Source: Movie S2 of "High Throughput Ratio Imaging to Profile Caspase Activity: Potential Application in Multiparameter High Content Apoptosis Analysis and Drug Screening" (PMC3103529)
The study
The authors make cancer cell lines that stably express FRET sensors for caspases and adapt them to live, image-based drug screening, reading caspase activity alongside other cell death parameters in individual cells.

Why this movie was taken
It is an initial test of whether two readouts can be followed together in living cells. MCF7 cells carry SCAT3, a CFP-Venus (YFP variant) sensor joined by a DEVD linker that caspase-3/7-type activity can cut. Uncut sensor gives FRET and looks green in the merge; cut sensor loses FRET and shifts towards cyan/blue. Red is TMRM, a dye reporting mitochondrial membrane potential; its signal falls if the potential is lost. Cells were treated with Actinomycin D and imaged every 10 min after drug addition, with a 20x objective and a CARV confocal imager. Single panel of merged channels, 118 frames, played at 30 frames per second. No clock or scale bar is printed.

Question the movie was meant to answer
Can mitochondrial membrane potential and caspase activity be followed together in the same living cells during drug treatment, and how does each behave over time?

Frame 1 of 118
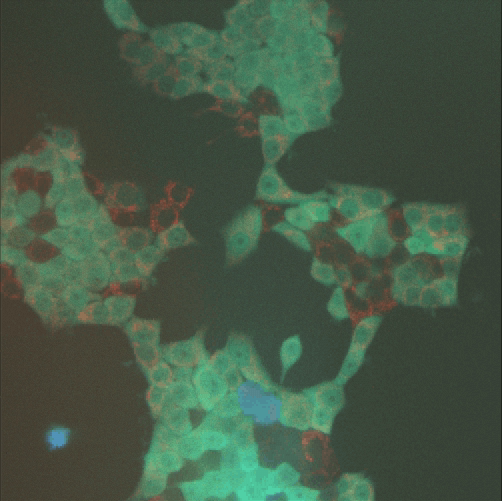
These are MCF7 breast cancer cells, growing as cohesive epithelial islands joined by narrow bridges of cells. Their mitochondria pump protons to hold a membrane potential, which draws in TMRM, while their executioner caspases normally sit as inactive zymogens. From other work, actinomycin D blocks transcription, so short-lived survival proteins such as Mcl-1 run down; Bax and Bak can then permeabilise the outer mitochondrial membrane, releasing cytochrome c and activating caspase-9. MCF7 cells lack functional caspase-3, so caspase-7 probably does most of the DEVD cutting. The experiment asks how SCAT3 cleavage and loss of potential are ordered in each cell.

At the start, most cells are alive and caspase-quiet: they are spread and tightly joined, with SCAT3 giving the high-FRET signal through cytoplasm and nucleus, and nucleoli standing out as darker spots. Mitochondria are polarised, with TMRM ringing the nuclei in granules and threads. It is plainest in cells with little sensor, whose SCAT3 does not mask it in the merge, so these need not be more energised. A small, compact isolated cell already shows the low-FRET signal, probably from death before or unrelated to the drug. A broad low-FRET patch within the lower island is less clear: its flat shape could equally mean cells expressing a sensor with defective Venus.

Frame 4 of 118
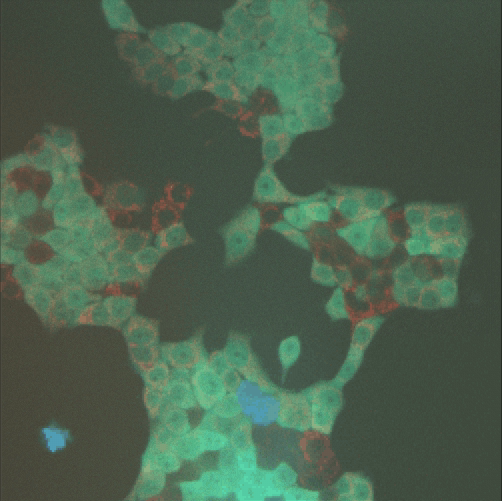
Thirty minutes on, the islands have not visibly entered apoptosis: cells stay spread and joined, SCAT3 keeps its high-FRET signal, and TMRM still marks granular, polarised mitochondria around the nuclei. This lag fits how actinomycin D is known to act. Blocking transcription does not cut the caspase sensor directly; existing survival proteins must first run down, which usually takes hours.

The isolated low-FRET cell is the exception. It starts nearly round, pushes out small projections, then becomes angular, with its outline changing at every time point. Its cortex is therefore still being remodelled, probably by actin and myosin. It could be an apoptotic cell still blebbing, its sensor cut before recording began, or a living cell probing its surroundings while carrying a sensor with poor Venus signal; ten-minute sampling cannot separate these. The low-FRET patch in the lower island stays flat and attached, without shrinking, which favours a sensor defect over active caspase there.

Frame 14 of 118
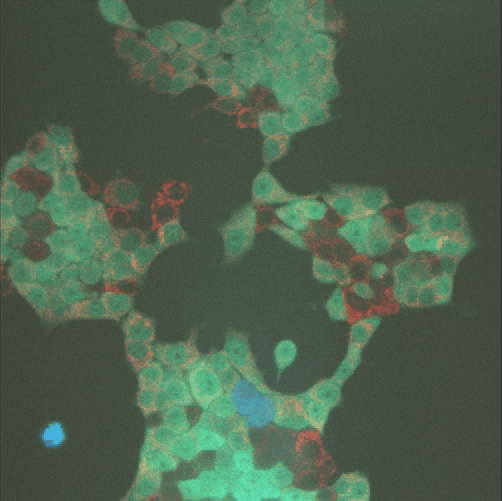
A little over two hours into the recording, the islands are still in the lag before execution. Cells keep high-FRET SCAT3, and their mitochondria still hold TMRM, so neither caspase activation nor loss of potential has spread. TMRM granules stand out more clearly around many nuclei, but this does not establish hyperpolarisation: dye equilibration, a fading background haze or mitochondria gathering as cells thicken could each do it.

The cells are changing shape slightly. Some free margins draw in and cells on the narrow bridge look more compact, while the teardrop-shaped cell rounds up and its tail shortens. Actomyosin tension or weaker adhesion could cause this; with FRET intact, it is not evidence of apoptosis.

The isolated low-FRET cell keeps changing its projections, then becomes rounder, more compact and brighter. That suits late blebbing or contraction of a living cell, so its fate stays open. The attached low-FRET patch rounds at its edges without collapsing, still favouring a sensor defect.

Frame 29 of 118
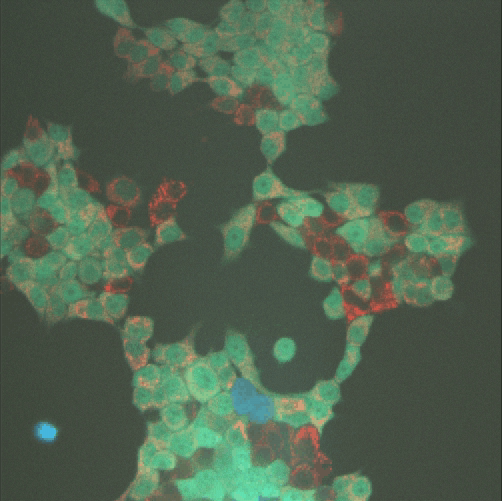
Nearly five hours into the recording, the cells are loosening and contracting while their caspases stay quiet. The teardrop-shaped cell has gradually pulled in its tail and become round, yet its SCAT3 remains high-FRET, so rounding comes before any detectable DEVD cleavage here. Within the islands, cell outlines are rounder and small gaps open between neighbours, probably because tension now exceeds adhesion; failure to replace short-lived proteins after transcription block could contribute, though mitotic-like rounding is possible for single cells.

Mitochondria remain polarised. TMRM gathers into brighter clumps and crescents beside many nuclei, and its brightest signal has climbed by roughly two-thirds since the start, so neither bleaching nor early depolarisation dominates yet. Mitochondria crowding together as cells thicken, slow dye loading or real hyperpolarisation could each explain the rise.

The isolated low-FRET cell shrinks and becomes smoother, shifting the balance towards an apoptotic remnant. The attached low-FRET patch persists without collapse. A low-FRET sliver at the lower border has been there since the start, so it is not a new conversion.

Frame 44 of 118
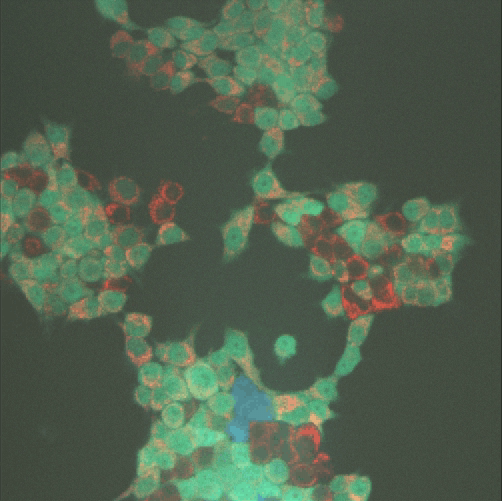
A little over seven hours into the recording, the first cells have begun to die while most still resist: SCAT3 generally stays high-FRET and TMRM is near its brightest.

The first caspase conversion came at about six hours. A high-FRET cell with a TMRM crescent, touching the low-FRET patch, shifts to low FRET over about 40 minutes, becoming bright and compact, while its crescent fades over the same interval. Cleavage and loss of potential are therefore inseparable at this sampling, as expected if caspase-7 fires soon after outer-membrane permeabilisation. The cell then flattens and dims against the patch.

The lower cell of the right bridge behaves differently: its TMRM disappears within about an hour while FRET stays intact, so potential can fail without prompt caspase activity.

Two sparsely sensor-labelled cells outside the left island have rounded, their mitochondria forming compact rings around the nuclei. The former teardrop cell puts out a small basal protrusion with FRET intact, perhaps re-spreading or an early bleb. The isolated low-FRET cell swells, then loses its signal within 20 minutes, leaving a faint ghost; this favours rupture of an apoptotic remnant, although detachment remains possible.

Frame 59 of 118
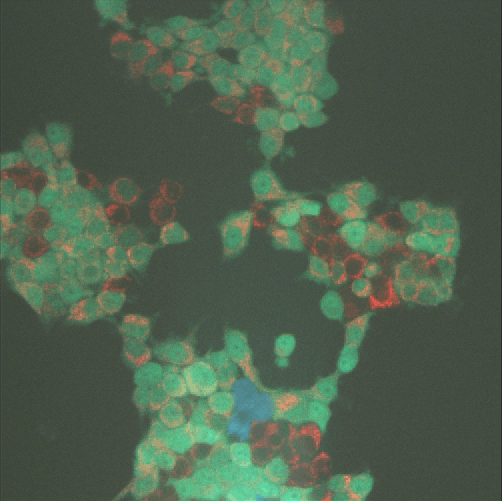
Nearly ten hours into the recording, more cells lose mitochondrial potential before detectable DEVD cleavage. A cell on the inner margin of the right island holds TMRM granules at its base, then within about half an hour becomes smooth, swollen and rounded, with no clear TMRM while SCAT3 stays high-FRET. Outer-membrane permeabilisation is a plausible cause, though rounding could also shift mitochondria out of the optical section. At the lower island's outer corner, a cell sheds small blebs and loses most of its TMRM over about an hour, also with FRET intact. Beside the right-island cell, a sensor-poor cell's bright TMRM fades over one to two hours; its caspase activity cannot be read. Across the field TMRM has stopped rising and begun to decline, through depolarisation, bleaching or both.

The former teardrop cell's protrusion lengthens and pinches into a bud, favouring a bleb over re-spreading, with FRET still intact. Small high-FRET fragments beside the upper bridge are probably shed blebs.

The original low-FRET patch stays flat and attached. A dark spot has appeared where it meets the converted cell, but its place at their boundary makes it a poor sign of a healthy nucleus. Most cells remain polarised and caspase-quiet.

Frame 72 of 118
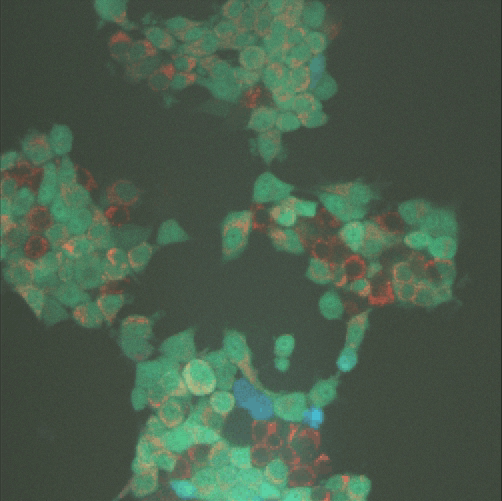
Nearly twelve hours in, caspase activation is spreading, cell by cell. The smooth, high-FRET cell at the lower island's outer corner shifts to low-FRET SCAT3 within about 20 to 40 minutes while condensing, probably through caspase-7. It had lost most of its TMRM about an hour earlier, so in this cell mitochondrial failure clearly comes first. The right-bridge cell, depolarised since about seven hours, now also shifts, but slowly and more than two hours after its TMRM disappeared. Single cells convert at the upper island's margin and the lower island's base.

Depolarisation is clearer too. The corner cell's inner neighbour loses its TMRM cluster over about two hours and a left-bridge cell loses its crescent, both with FRET intact so far. Nearby cells keep bright TMRM, so bleaching alone is unlikely. This order fits outer-membrane permeabilisation preceding detectable cleavage. The two rounded cells outside the left island fade and disappear, by depolarisation or detachment.

The cell that converted at about six hours swells and then empties within about 20 minutes, leaving a smooth, rounded space. Its membrane probably ruptured, some five and a half hours after cleavage; the original patch beside it persists.

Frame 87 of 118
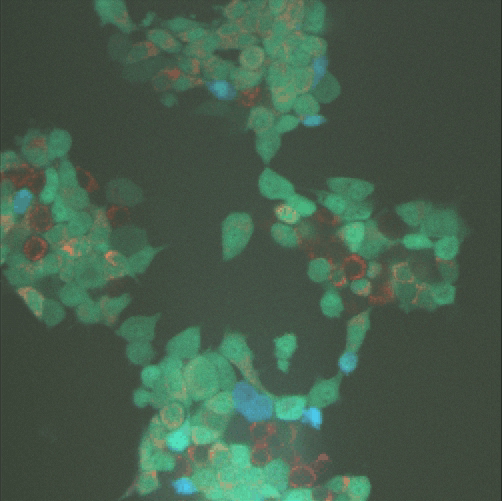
A little over fourteen hours in, mitochondrial failure is spreading faster than detectable executioner caspase activity. The isolated pear-shaped cell's TMRM declines for hours, then its remaining granules go within about half an hour; the upper left-bridge cell and a right-island cell also lose theirs, all with SCAT3 FRET intact. Bright TMRM rings persist in a few cells, so bleaching cannot explain it all, although it may add to the general dimming.

DEVD cleavage remains scattered: single cells at two margins of the upper island and one in the left island convert and condense, while one in the lower island only begins to shift. The upper island's left-margin cell had lost its TMRM over an hour before its sensor shifted, again putting potential first. Converted cells stay low-FRET, as expected when the linker is cut irreversibly.

The smooth right-island cell that seemed depolarised nearly five hours ago is still high-FRET. In many other cells, caspases fire soon after outer-membrane permeabilisation; lack of caspase-3, inhibition by XIAP, which blocks active caspase-7 (PMC5729535), or depolarisation without cytochrome c release could explain this delay.

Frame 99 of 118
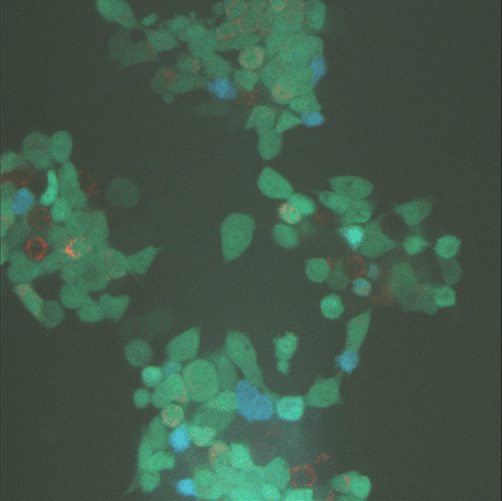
A little over sixteen hours in, loss of mitochondrial potential has become widespread, while DEVD cleavage still advances cell by cell. In the right island, TMRM outlines around several nuclei fade over roughly an hour as SCAT3 stays high-FRET. Two left-island cells keep bright TMRM, so bleaching can account for only part of the general decline.

Caspase activity completes slowly in the lower-island cell that had begun to shift, and two small rounded right-island cells now convert. One still has TMRM granules against its edge; either some potential outlasts cleavage or a neighbour overlaps it.

Some cells may now be dying without detectable cleavage. The upper left-bridge cell, already depolarised, loses its high-FRET signal within about an hour, leaving a faint ghost in place. That suggests membrane leakage, perhaps energy failure with little caspase-7 activity, though drifting out of focus is possible. The low-FRET corner cell turns ragged, spreads out as its sensor dims, and is gone within about 20 minutes, roughly five and a half hours after cleavage. That sequence favours late rupture over detachment.

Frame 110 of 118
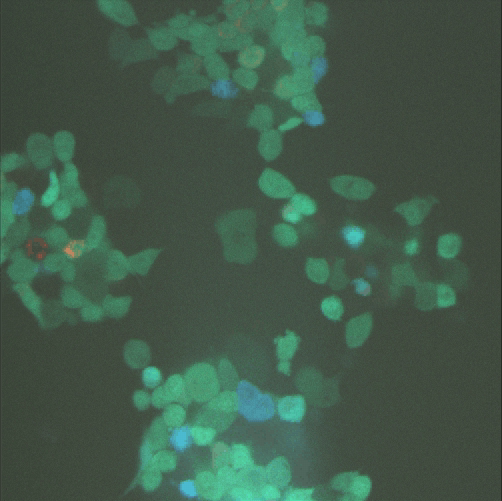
A little over eighteen hours in, many cells are rupturing without detectable DEVD cleavage. The pear-shaped cell, depolarised about four hours earlier, pushes out large blebs, then within about 20 minutes flattens and dims to a pale cell with its nucleus outlined. Two cells on the lower island's inner margin swell and fade almost completely, and a bridge cell beside it balloons as its sensor thins. Several right-island neighbours also vanish. What SCAT3 remains is high-FRET, so this looks like necrotic lysis: ATP probably runs out, ion pumps fail, water enters and soluble sensor leaks away. Brief cleavage just before leakage cannot be excluded. This supports leakage over focal drift for the upper left-bridge cell.

The low-FRET right-bridge cell swells and empties too, so caspase-positive cells can also end by lysis.

TMRM rings in the right and lower islands fade over one to two hours, leaving two left-island cells among the last clearly polarised. New conversions are few; one right-island cell shifts gradually towards low FRET.

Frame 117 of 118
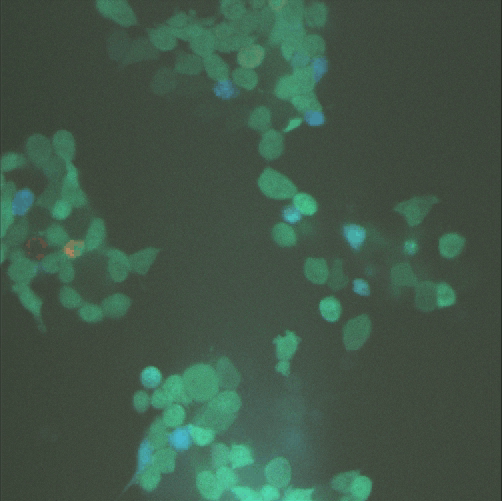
A little over nineteen hours in, lysis dominates while caspase activation still reaches only single cells. Depolarised cells with intact FRET lose their sensor within tens of minutes. The pear-shaped cell's pale remnant fades out, and a round cell above the lower island turns ragged, then empties. This progressive fading in place supports membrane leakage. Caspase-positive cells lyse too: the one at the lower island's base flattens and empties about seven hours after its conversion. The long-lived low-FRET patch also empties over 20 to 40 minutes, so its fate does not reveal whether its sensor was defective or cut. Its neighbour, depolarised for hours and at intermediate FRET, stays compact until it suddenly swells, blebs and leaks.

Caspase activity is not finished: a small bridge cell shifts to low FRET as its residual TMRM disappears, and a tailed cell on the lower island's outer edge converts while still attached. Little TMRM remains, chiefly in one left-island cell, while its partner's ring dims. The two readouts can therefore be followed together. Potential fails an hour or more before cleavage in several cells and often without it, but in others the two change almost together.

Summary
MCF7 mitochondria hold a membrane potential that retains TMRM, while executioner caspases stay inactive and SCAT3 intact. Actinomycin D is known to block transcription, so short-lived survival proteins probably run down before cells die. For about seven hours, most cells stayed polarised and high-FRET, TMRM brightened nearly twofold in the brightest mitochondria, and many cells contracted and rounded. The first SCAT3 cleavage came at about six hours, when one lower-island cell shifted to low FRET over about 40 minutes as its TMRM faded. From about seven hours, single cells lost TMRM with FRET intact. After ten hours more cells converted, one by one, fast or slowly. Caspase-7 is the likely protease, because MCF7 lacks functional caspase-3 and can activate caspase-7 (PMC4329194). Between 14 and 16 hours, loss of TMRM became widespread, while conversions stayed scattered. From 16 hours, and mostly after 18, depolarised high-FRET cells swelled, dimmed and emptied, consistent with membrane lysis; several caspase-positive cells also lysed, about five to seven hours after cleavage. By 19 hours TMRM survived in very few cells, while many cells remained high-FRET.

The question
Largely yes. Both signals can be followed together in the same cells: TMRM and high-FRET SCAT3 coexist in most cells through frames 1–44 and diverge widely in 72–117. In several cells the order is readable. The corner cell lost most TMRM about an hour before cleavage, an upper-island cell over an hour before, and the right-bridge cell more than two hours before. The order is not universal: the cell of frame 36 changed in both signals together, and one converting at frame 99 seemed to retain TMRM. Many cells depolarised and lysed without detectable cleavage. Limits remain: bright SCAT3 masks TMRM in the merge, sensor-poor cells give no caspase reading, rounding moves mitochondria out of focus, and bleaching may add to late dimming. Without untreated cells, the change cannot all be assigned to the drug.

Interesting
First, a right-island cell lost its TMRM by frame 58 and was still mostly high-FRET at 117, nearly ten hours later, whereas the cell of frame 36 cleaved SCAT3 as its TMRM faded. Depolarisation may not release cytochrome c, or XIAP and missing caspase-3 may stall execution. I am fairly confident of the contrast, less of its cause. Testing: image tagged cytochrome c with SCAT3, restore caspase-3, or inhibit XIAP.

Second, the former teardrop cell budded by frame 59 and was knobbly by 99–117, yet kept high FRET. In apoptotic fibroblasts, forceful contraction and blebbing require caspase-cleaved ROCK1 (PMC8087448), so uncleaved, Rho-driven contractility may act here. I am confident of the shape change, not its cause. Testing: ROCK inhibition with and without a pan-caspase inhibitor, and ROCK1 blots.

Third, nucleoli, distinct dark spots in frame 1, become fainter in some cells, most clearly the pear-shaped one, but small spots can still be seen around frames 99–105. Actinomycin D blocks rRNA synthesis and may have shrunk them, though rounding and defocus could hide them. Confidence is low. Testing: three-dimensional imaging of tagged fibrillarin and UBF, with controls.

